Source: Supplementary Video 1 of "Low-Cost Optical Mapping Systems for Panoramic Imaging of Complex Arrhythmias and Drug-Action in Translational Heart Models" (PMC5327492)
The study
The authors build optical mapping systems from inexpensive CMOS cameras and LEDs, and test them on isolated, Langendorff-perfused pig and rabbit hearts.

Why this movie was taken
It tests Optical Mapping System 1, with four cameras spaced 90° apart around one pig heart. The heart is stained with the voltage dye di-4-ANEPPS, treated with blebbistatin to reduce contraction, and paced electrically at one point on its surface (400 ms cycle length). The four panels, CAM1 to CAM4, show the same heart at the same time, probably as anterior, left lateral, posterior and right lateral views in that order; neighbouring views overlap. Colour is normalized fluorescence, reporting transmembrane voltage; no colour bar is printed, but dark red is presumably low and yellow high (depolarized). Black is background. Recording was at 400 frames per second (2.5 ms per frame); playback appears slowed and many movie frames are repeats. No clock or scale bar is printed.

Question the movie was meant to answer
Where and when does electrical activity appear on the heart surface during point pacing, and how does it look from each of the four views?

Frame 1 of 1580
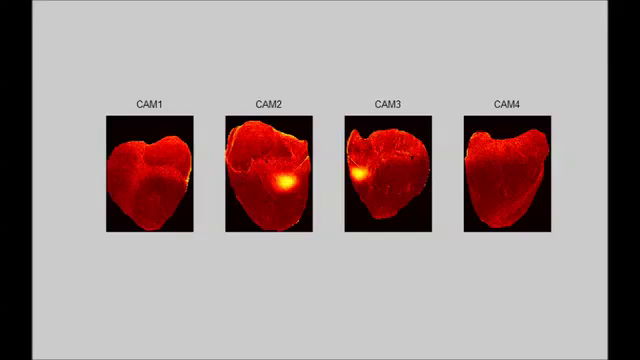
The pig heart's ventricular wall works as an electrically coupled sheet. Each myocyte rests at a negative potential, fires when sodium channels open, then passes current through gap junctions to its neighbours, fastest along the fibre direction. Normally the His-Purkinje network triggers the ventricles almost synchronously from the inner surface, and calcium entry then drives contraction. Here an electrode starts the beat at one surface point, so activation should spread largely from muscle cell to muscle cell, although it may also engage Purkinje fibres deeper down. Blebbistatin blocks myosin, leaving the electrical signal with little motion, and di-4-ANEPPS in the membranes reports voltage. The experiment asks whether four cameras can follow one wave around the whole heart.

The heart has probably just been captured by a stimulus. A compact patch of basal ventricle, about a quarter of the way from the atrioventricular groove to the apex, is depolarized in CAM2 and also near the edge of CAM3. Neighbouring views overlap, so this is most likely a single focus on the posterolateral left ventricle, seen twice. The remaining ventricle and the atria show low signal, consistent with resting, excitable muscle. Thin bright outlines, including one in CAM1, are more likely edge artefacts than activation.

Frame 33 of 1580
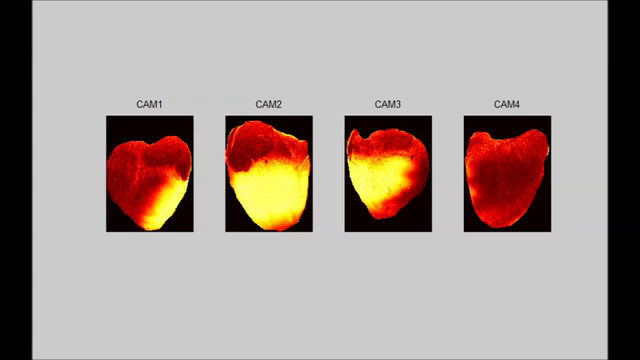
The paced beat is spreading through the left ventricle as one continuous wave: each depolarized myocyte supplies gap-junction current that brings its resting neighbours to sodium-channel threshold. The patch grew in step in CAM2 and CAM3, supporting a single focus. It first widened modestly, somewhat more around the ventricle than toward the apex, probably reflecting epicardial fibre direction. It then swept quickly over the lateral wall to the apex, onto the anterior wall in CAM1 and across much of the posterior wall in CAM3; CAM4's adjoining edge is just beginning to depolarize.

The later acceleration could come from a flatter front, faster intramural fibres or Purkinje recruitment; surface signals cannot separate these. Muscle at the pacing site stays depolarized behind the front, as expected for the plateau, when calcium current balances potassium efflux. The atria remain low above the atrioventricular groove, consistent with its insulating fibrous tissue. Most right-sided ventricle in CAM4 still awaits the wave.

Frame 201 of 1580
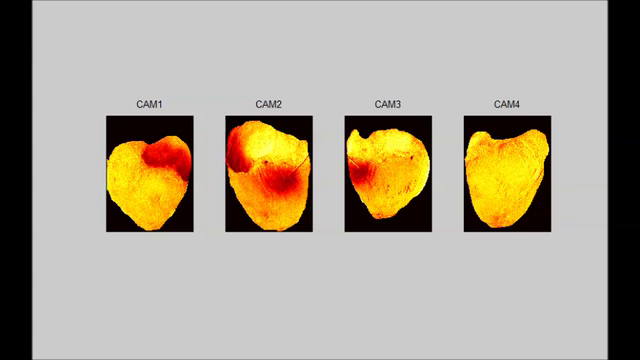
The ventricles have finished depolarizing, held their plateau and begun to recover. The fronts wrapping around from the anterior and posterior walls closed on the right ventricular base in CAM4 and CAM1, the last ventricular muscle to fire. Activation was quick; the plateau then lasted much longer. Now the paced area repolarizes first in both CAM2 and CAM3, while the remaining ventricle only dims slightly. The earliest muscle to activate is thus the earliest to recover, probably as calcium channels inactivate and delayed-rectifier potassium current takes over, although regional differences in action potential duration could contribute.

The atria fire separately and late. Depolarization appears first in the posterior left atrial region of CAM2 and CAM3, then reaches the right atrium in CAM4, leaving the left appendage in CAM1 and CAM2 mostly resting. This order and delay suggest slow retrograde conduction through the AV node, but an independent atrial beat remains possible.

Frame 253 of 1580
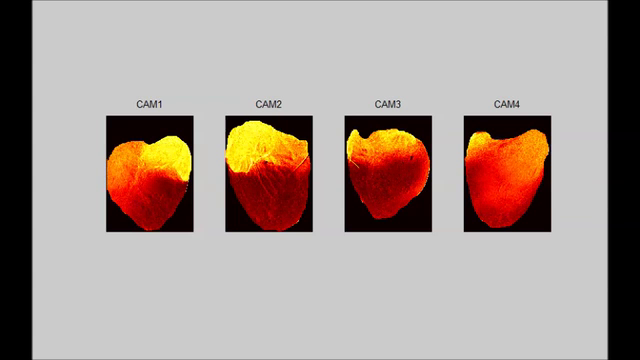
Ventricular recovery now sweeps along nearly the same route as activation: outward from the paced site over the lateral left ventricle to the apex, then across the posterior and anterior walls. CAM2's ventricle is almost fully repolarized, while the right ventricular base in CAM1 and CAM4, last to fire, is still only partly recovered. The boundary is a broad gradient because each myocyte repolarizes gradually as its own potassium currents outweigh inward current, and gap junctions smooth differences between neighbours; recovery needs no threshold-driven front. The matching order suggests that activation time largely sets recovery time here. One exception is the apical tip in CAM3 and CAM4, which half recovers about 30 ms before muscle slightly above it that fired at nearly the same time; a locally shorter action potential or residual motion could explain this. Recovered left ventricle is probably regaining sodium-channel availability, ready for the next stimulus.

The atrial wave quickly completed its course through the left appendage, which stays depolarized above resting ventricle, strengthening the evidence for insulation at the groove. The earlier-activated posterior atrium is already dimming, so atrial recovery also appears to begin where activation came first.

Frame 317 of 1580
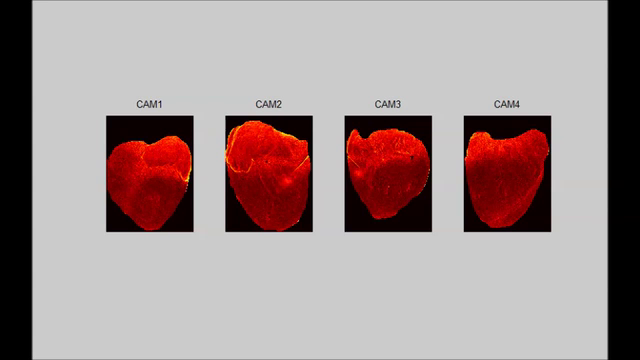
The heart completes one electrical cycle and starts the next. The right ventricular base, last to fire, finishes repolarizing last in CAM4 and CAM1, leaving almost all ventricular muscle near rest. The atria then fade too, the left appendage among the last, so they fired well after the ventricles yet recover only shortly behind them. Their action potential therefore looks shorter, as known in other hearts, where atrial myocytes have a weaker plateau and extra repolarizing potassium currents. Slight residual atrial signal could be unfinished recovery or a normalization offset; the thin appendage outlines are probably motion artefacts.

A small depolarized spot now appears in both CAM2 and CAM3 at the original focus, in muscle that has been recovered for some time. It is most likely the next paced stimulus, exciting sodium channels that have regained availability. Its return to the same place supports pacing as the origin, although it has not yet spread.

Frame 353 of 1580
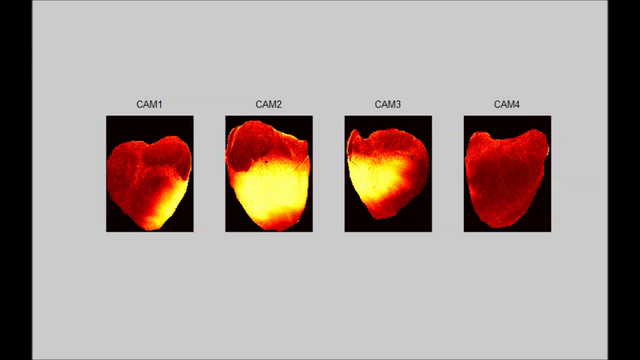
The second stimulus has captured the ventricle. The spot at the focus ignites the surrounding muscle, confirming that the myocytes there had recovered enough sodium channels to sustain a propagating wave. Activation again starts as a compact patch that widens around the ventricle. It then sweeps over the lateral left ventricle in CAM2, along the anterior wall's left border in CAM1 and across the posterior wall in CAM3, while CAM4's right side remains largely at rest. If one cycle is 400 ms, this took roughly 45 ms. The repeat of the first beat's route suggests a fixed source and stable tissue pathways.

The front is uneven: its anterior side pushes toward the apex ahead of the posterior side, leaving a notch in CAM2. Fibre orientation or excitation arriving from deeper layers could explain this.

The atria dim further without firing, so their earlier residual signal was at least partly unfinished recovery. Their continued rest beside depolarized ventricle again supports insulation at the groove.

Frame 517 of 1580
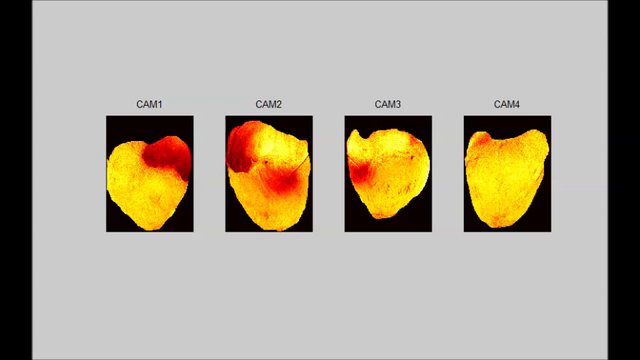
The ventricle repeats the first beat in full, so source, pathways and recovery are stable over two cycles. The notch in the front fills in, and the waves converge again on the right ventricular base in CAM4 and CAM1. If one cycle is 400 ms, this region is nearly all that remains to fire about 80 ms after the stimulus. The ventricle then holds its plateau until the paced site repolarizes first in CAM2 and CAM3, a clear patch of low voltage in still-depolarized muscle.

The atria stay at rest through the plateau, then fire in the same order: posterior left atrium first, with the right atrium in CAM4 beginning to follow and the left appendage still largely unexcited. They appear at the same phase as last time, with onset roughly 200 ms after the stimulus. This one-to-one locking makes slow retrograde AV nodal conduction more likely and an independent atrial rhythm less so, though two beats cannot settle it.

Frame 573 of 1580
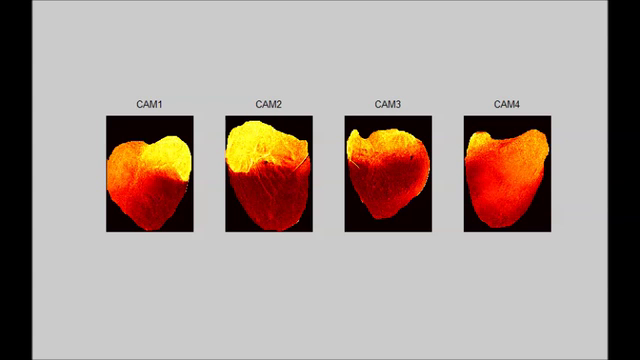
The ventricle recovers from its second beat much as it did from the first. Repolarization deepens at the paced site and spreads over the lateral left ventricle to the apex in CAM2, then across the posterior wall in CAM3 and the anterior wall in CAM1. It took roughly 60 ms to clear CAM2's ventricle, if one cycle is 400 ms. The right ventricular base in CAM1 and CAM4 is again only partly recovered. The close match at this phase gives no visible sign of beat-to-beat alternation in action potential duration, suggesting that potassium-current recovery and calcium handling are stable at this rate.

The atrial wave fills the right atrium and left appendage within about 25 ms. The appendage's outer side fires last: CAM1 shows patchy excitation nearer the midline while the side shared with CAM2 is still at rest. The wave probably enters from more than one direction, perhaps guided by muscle bundles. The posterior atrium now dims first, while the appendage stays depolarized beside recovered ventricle without visibly re-exciting it.

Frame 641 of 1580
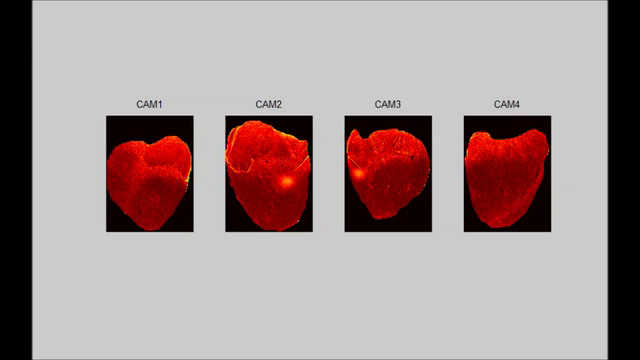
The heart finishes its second cycle and the third stimulus arrives. The right ventricular base again repolarizes last, reaching near rest in CAM4 and CAM1 about 40 ms into this interval if one cycle is 400 ms. The atria follow: the posterior left atrium dims ahead of the left appendage in CAM1 and CAM2, but the small right atrial area in CAM4 lingers about as long as the appendage, although it fired some 10 ms or more before most of it. Atrial recovery therefore follows activation order only in part. Potassium efflux has probably brought both chambers back toward negative potentials, with the slight atrial excess again partly unfinished recovery.

A small depolarized spot then reappears at the same focus in CAM2 and CAM3, one cycle after the last, in muscle that has rested for at least 85 ms. The right ventricular base recovered later, but if the route repeats, it will also be reached about 100 ms later. Matching delays would give both regions comparable time to restore sodium channels, favouring uniform conduction.

The atria show no beat of their own in this pause; retrograde waves may be resetting the sinus node.

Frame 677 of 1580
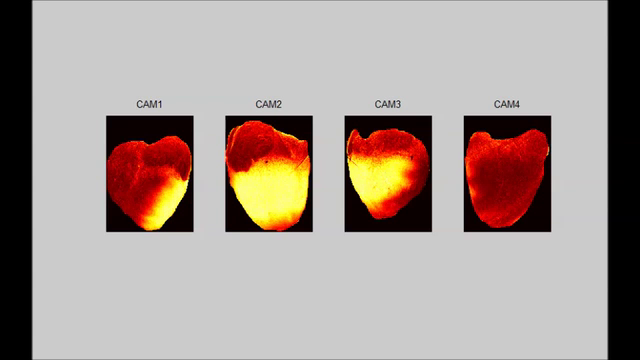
The third stimulus captures the ventricle, and the wave again starts slowly and then accelerates. For about the first 20 ms (taking one cycle as 400 ms), the patch in CAM2 and CAM3 widens mainly around the ventricle. A small, curved front must charge more resting muscle than lies behind it, which probably slows its early spread. As the front broadens, each myocyte has less resting muscle to charge; deeper fibres or Purkinje tissue may also help. Over the next 20 ms or so, the front's apparent speed nearly doubles and it crosses most of the lateral wall, so the acceleration is more than the geometric growth of an expanding patch.

The anterior limb again leads: much of the strip along CAM1's left border depolarizes within about 3 ms, with the apex following some 8 ms later, while the posterior apex in CAM3 lags a little further. This third appearance makes a fixed anatomical cause more likely than chance variation.

The extent closely matches the second beat at this phase, so conduction shows no visible alternation. CAM4 is only beginning to activate at its posterior edge, and the atria remain at rest, dimming further.

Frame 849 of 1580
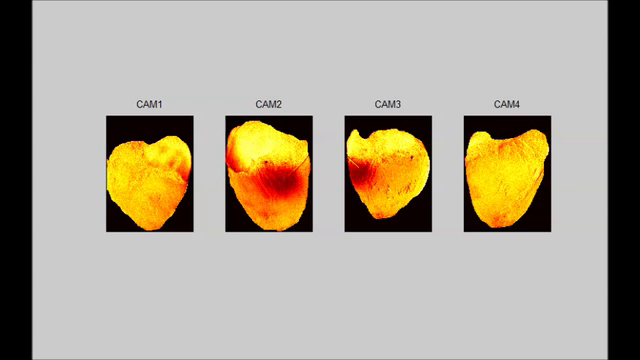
The third beat finishes activating, holds its plateau and starts to recover, as before. The front closes on the right ventricular base in CAM4 and CAM1. The whole ventricle then stays depolarized while its signal slowly declines, probably as calcium current inactivates and potassium efflux gains. The paced site begins to repolarize first, about 200 ms after the stimulus if one cycle is 400 ms, and is half recovered by about 227 ms in CAM2 and CAM3. The apex also dims early in CAM3 and CAM4, although its posterior side activated late. Locally shorter action potentials could explain this, as could residual motion, so activation time may not set recovery alone.

The atria start firing roughly 205 ms after the stimulus, in two patches of posterior left atrium. The wave then fills the right atrium by about 250 ms and, by the end of the interval near 260 ms, most of the left appendage; its outer side in CAM2 is again last. A third locked beat further favours retrograde AV nodal conduction over coincidence, and the patches fit multiple entry routes.

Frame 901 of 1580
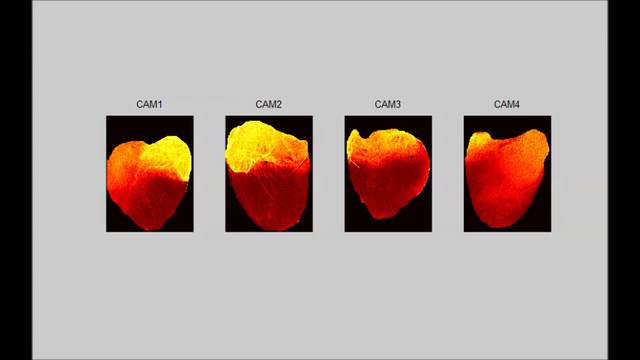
The left ventricle repolarizes from its third beat, and the order of recovery again largely follows the order of activation. Recovery widens from the paced site along the lateral wall and reaches the anterior side of the apex in CAM2, while the posterior apical edge, shared with CAM3, stays depolarized longer. That same side lagged during activation. The apical tip in CAM3 and CAM4 departs from this order: it becomes a small separate zone of recovery, half recovered about 25–30 ms before muscle just above it that fired at nearly the same time. Its recurrence at the same phase fits a locally shorter action potential, but its signal also sags early in the plateau, so residual motion remains possible.

CAM2's ventricle clears within about 55 ms if one cycle is 400 ms, similar to the second beat, so alternation remains undetected. Potassium efflux has probably returned most left ventricular myocytes toward rest, while the right ventricular base in CAM1 and CAM4 is only partly recovered.

The left appendage's outer side fires within about 10 ms, completing atrial activation. The posterior left atrium then dims first, leaving the appendage and the right atrial area in CAM4 more strongly depolarized.

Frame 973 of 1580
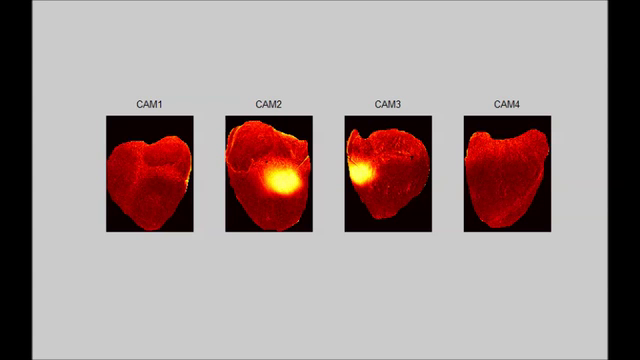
The heart completes its third electrical cycle, and the fourth stimulus captures the ventricle. The right ventricular base reaches near rest in CAM4 and CAM1 within about 45 ms (taking one cycle as 400 ms). The posterior left atrium fades before the left appendage, whereas the right atrial area in CAM4 keeps intermediate signal about as long as the appendage, so the atria recover only partly in activation order. Neither chamber fires before the next stimulus.

A small spot of intermediate signal then appears at the usual focus in CAM2 and CAM3. About 15 ms later it is a strongly depolarized patch, already wider around the ventricle than toward the apex. Its weak start probably reflects a few excited myocytes averaged with resting muscle around and beneath them. Once enough cells fire together, their sodium current exceeds what resting neighbours drain through gap junctions, and the wave sustains itself.

The patch's graded rim is probably partly optical blur from light scattering and depth, so the true front may be sharper. Similar intervals between stimuli support steady one-to-one capture.

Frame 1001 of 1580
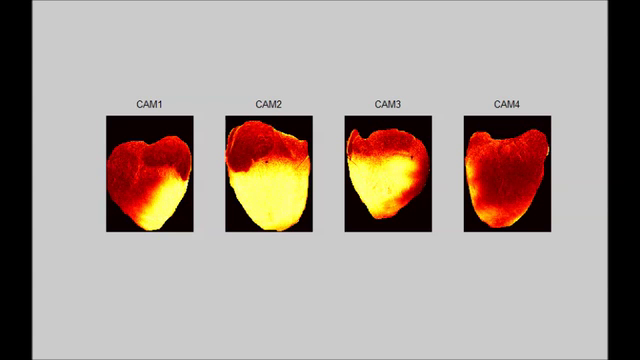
The fourth paced wave engulfs the left ventricle and starts to surround the right. Within about 35 ms (taking one cycle as 400 ms), the compact patch becomes a fully depolarized lateral wall in CAM2. The anterior limb again leads toward the apex, and the notch behind it fills last, so the uneven front has now recurred over four beats, as expected if fibre layout or another fixed pathway causes it.

On the posterior wall in CAM3, the front picks up speed after about 30 ms and then advances steadily, taking some 20 ms to depolarize about half of the visible wall. The upstroke there lasts about as long as on most of the lateral wall, so the intermediate signal ahead of the front is probably ordinary optical blur and gives no particular sign that deeper muscle fired first. The front stays ragged, with its basal side ahead.

In CAM1 the front is oblique, leading at the apex. CAM4 depolarizes along its posterior edge and around the apex, leaving the right ventricular free wall still at rest. The atria remain unexcited.

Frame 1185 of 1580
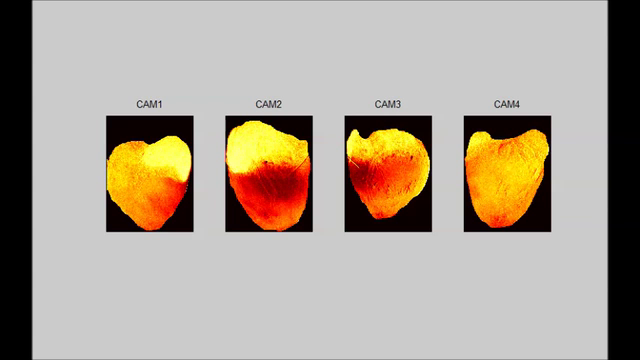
The heart runs through the fourth beat's activation, plateau and early recovery in the established order. The fronts close on the right ventricular base, still unexcited in CAM1 and CAM4 about 80 ms after the stimulus if one cycle is 400 ms, then the whole ventricle holds its plateau. Fine streaks appear across CAM2 midway through the plateau and soften later, perhaps from slight residual contraction that blebbistatin did not fully block.

The paced muscle then repolarizes while the posterior left atrium fires, and within about 40 ms the low-voltage area covers much of the lateral wall in CAM2 and reaches the posterior wall in CAM3. The apex is partly recovered, whereas the right ventricle has only dimmed, as expected where potassium currents gained the upper hand later.

The atrial wave has meanwhile filled the left appendage. A fourth locked response strengthens the case for retrograde AV nodal conduction. In a working heart, this reversed order would make the atria contract too late to fill the ventricles normally.

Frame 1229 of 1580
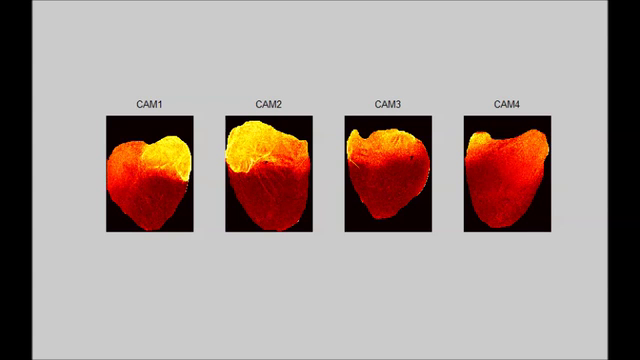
The fourth beat's recovery clears the left ventricle and moves into the right. Over about 55 ms, if one cycle is 400 ms, the posterior wall in CAM3 empties toward its far edge. In CAM4 low voltage advances from the posterior edge and the apex, leaving the right ventricular base beside CAM1 last. These are the sides from which activation entered, so late-firing myocytes are probably just reaching the phase when potassium efflux dominates. Most of CAM4's free wall falls together and softly, as expected of repolarization in each cell rather than a travelling threshold front.

This temporary gradient between recovered and partly recovered ventricle is what generates the T wave on an ECG. An early extra stimulus now might block in the late region and re-enter, but the next paced one is due roughly 65 ms later, and no extra beat appears.

The posterior atrium dims while the left appendage stays depolarized in CAM1 and CAM2, again without exciting the recovered ventricle below it.

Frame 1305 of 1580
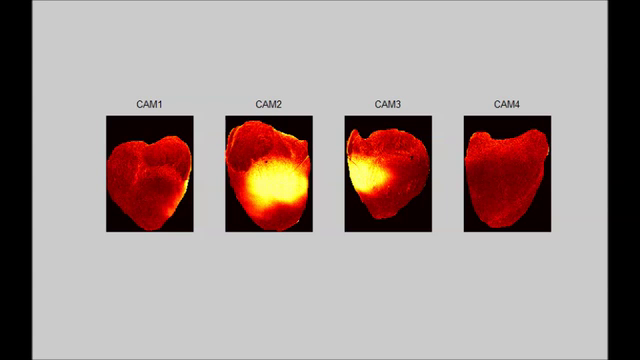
The heart finishes its fourth cycle, rests briefly, and is captured by the fifth stimulus. The right ventricular base reaches near rest in CAM4 and CAM1 within about 30 ms (taking one cycle as 400 ms). The left appendage fades more gradually, over some 65 ms. In such short pauses, pumps and exchangers normally clear calcium and help maintain ion gradients, though voltage dye cannot show this.

A faint spot then marks the usual focus, becomes a compact patch within about 15 ms, and more than doubles its width in the next 15 ms. Its anterior limb again reaches toward the apex in CAM2 and along CAM1's left border, while CAM4 stays at rest, so the uneven early spread recurs in a fifth beat.

The appendage keeps dimming as the ventricular patch nears the groove. It is barely recovered when the stimulus arrives, but in earlier beats the atrial wave took roughly 245–265 ms after the stimulus to reach it, which should give its sodium channels ample time to recover.

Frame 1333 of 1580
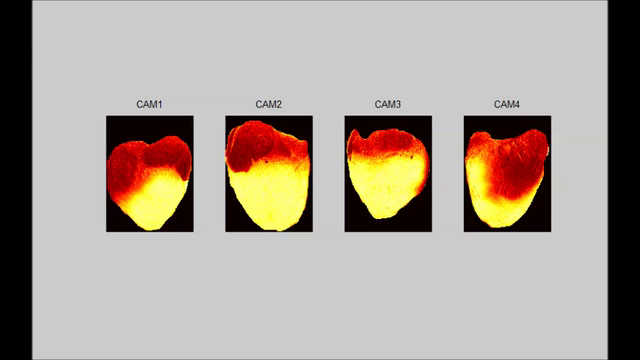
The fifth paced wave finishes the left ventricle and closes around the right from two sides. In about 20 ms (taking one cycle as 400 ms), it fills the lateral wall in CAM2, anterior limb and apex ahead of the notch as before. By the end of the interval, it has crossed nearly all of CAM3's posterior wall and climbs obliquely from the apex across CAM1.

In CAM4 the posterior edge starts first, then a broad apical rim depolarizes within about 6 ms, while the resting free wall shrinks more slowly afterward. The fast rim could be the anterior limb wrapping around the apex, or excitation from deeper muscle or Purkinje tissue reaching the surface almost at once; the slower phase fits spread from cell to cell.

The two limbs have joined around a resting right ventricular base. Where they meet, each probably ends against muscle whose sodium channels are still inactivated, so a paced beat should normally extinguish itself. The atria remain at rest.

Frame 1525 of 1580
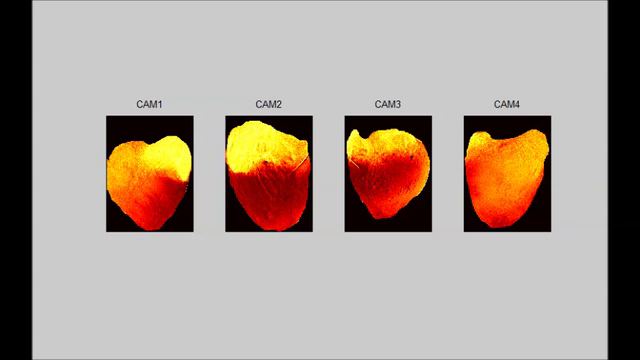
The heart carries its fifth beat through plateau and left ventricular recovery. The right ventricular base fires last in CAM1 and CAM4, within about 45 ms (taking one cycle as 400 ms), and the whole ventricle then stays depolarized for roughly 80 ms. Fine streaks sharpen across CAM2 and CAM1 late in the plateau, at much the same phase as in the fourth beat. Their timing fits weak residual contraction, since calcium release and any remaining myosin activity follow the voltage upstroke.

The paced muscle then repolarizes as patches of posterior left atrium fire. Over the next 40 ms the right atrium fills, and the appendage is excited unevenly in CAM1, its outer side last. Within another 40 ms low voltage covers CAM2's ventricle and much of CAM3's, while the right ventricle is only partly recovered.

Five atrial responses, locked to the stimulus within about 2 ms, make retrograde conduction the best explanation. The long delay favours the AV node over an accessory pathway, which bypasses nodal delay (PMC12135699). However, the first visible atrial activity is left and posterior and the septum is hidden, so a slow accessory connection is not excluded; blocking the node would be the decisive test.

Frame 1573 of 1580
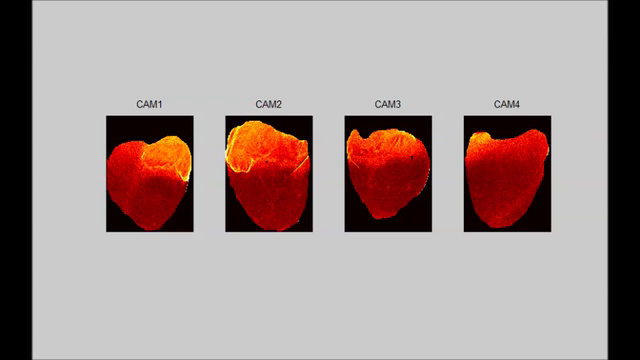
The heart finishes its fifth beat, with the ventricle back near rest and the atria still partly depolarized. Over about 60 ms, if one cycle is 400 ms, low voltage moves from the posterior edge and apex of CAM4 toward the right ventricular base beside CAM1, again last to recover. Most of this decline takes about 40 ms, as potassium efflux, probably joined late by inward-rectifier current, settles each myocyte.

The atria fade more slowly. The left appendage holds intermediate signal in CAM1 and CAM2, as does a small atrial area at CAM4's posterior edge, so the right atrium may not recover uniformly. Sharpening appendage outlines probably reflect slight residual atrial contraction.

No sixth stimulus appears before this frame, though one is due shortly. Across five cycles, the four views fit one posterolateral left ventricular focus, two limbs meeting at the right ventricular base, recovery in similar order and a locked, probably retrograde, atrial response.

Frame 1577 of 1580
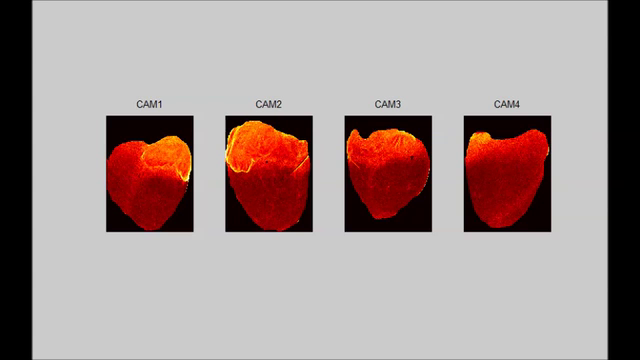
The heart barely changes over these roughly 5 ms (taking one cycle as 400 ms), which fits the slow tail of repolarization. The right ventricular base in CAM1 and CAM4 dims very slightly toward the level of the left ventricle. As each myocyte nears the potassium equilibrium potential, the driving force on potassium efflux shrinks, so the last few millivolts are probably recovered slowly.

The left appendage in CAM1 and CAM2 and the small atrial area in CAM4 still hold intermediate signal above resting ventricle, without visibly exciting it. Some of this could be a motion or normalization offset, but earlier cycles showed the atria dimming further into the next beat, so unfinished recovery probably contributes.

No sixth stimulus has appeared; by the earlier spacing it is due about 25–30 ms from now, after the movie ends. The quiet paced site shows that this ventricle is not firing by itself in the pause, consistent with pacing driving each beat.

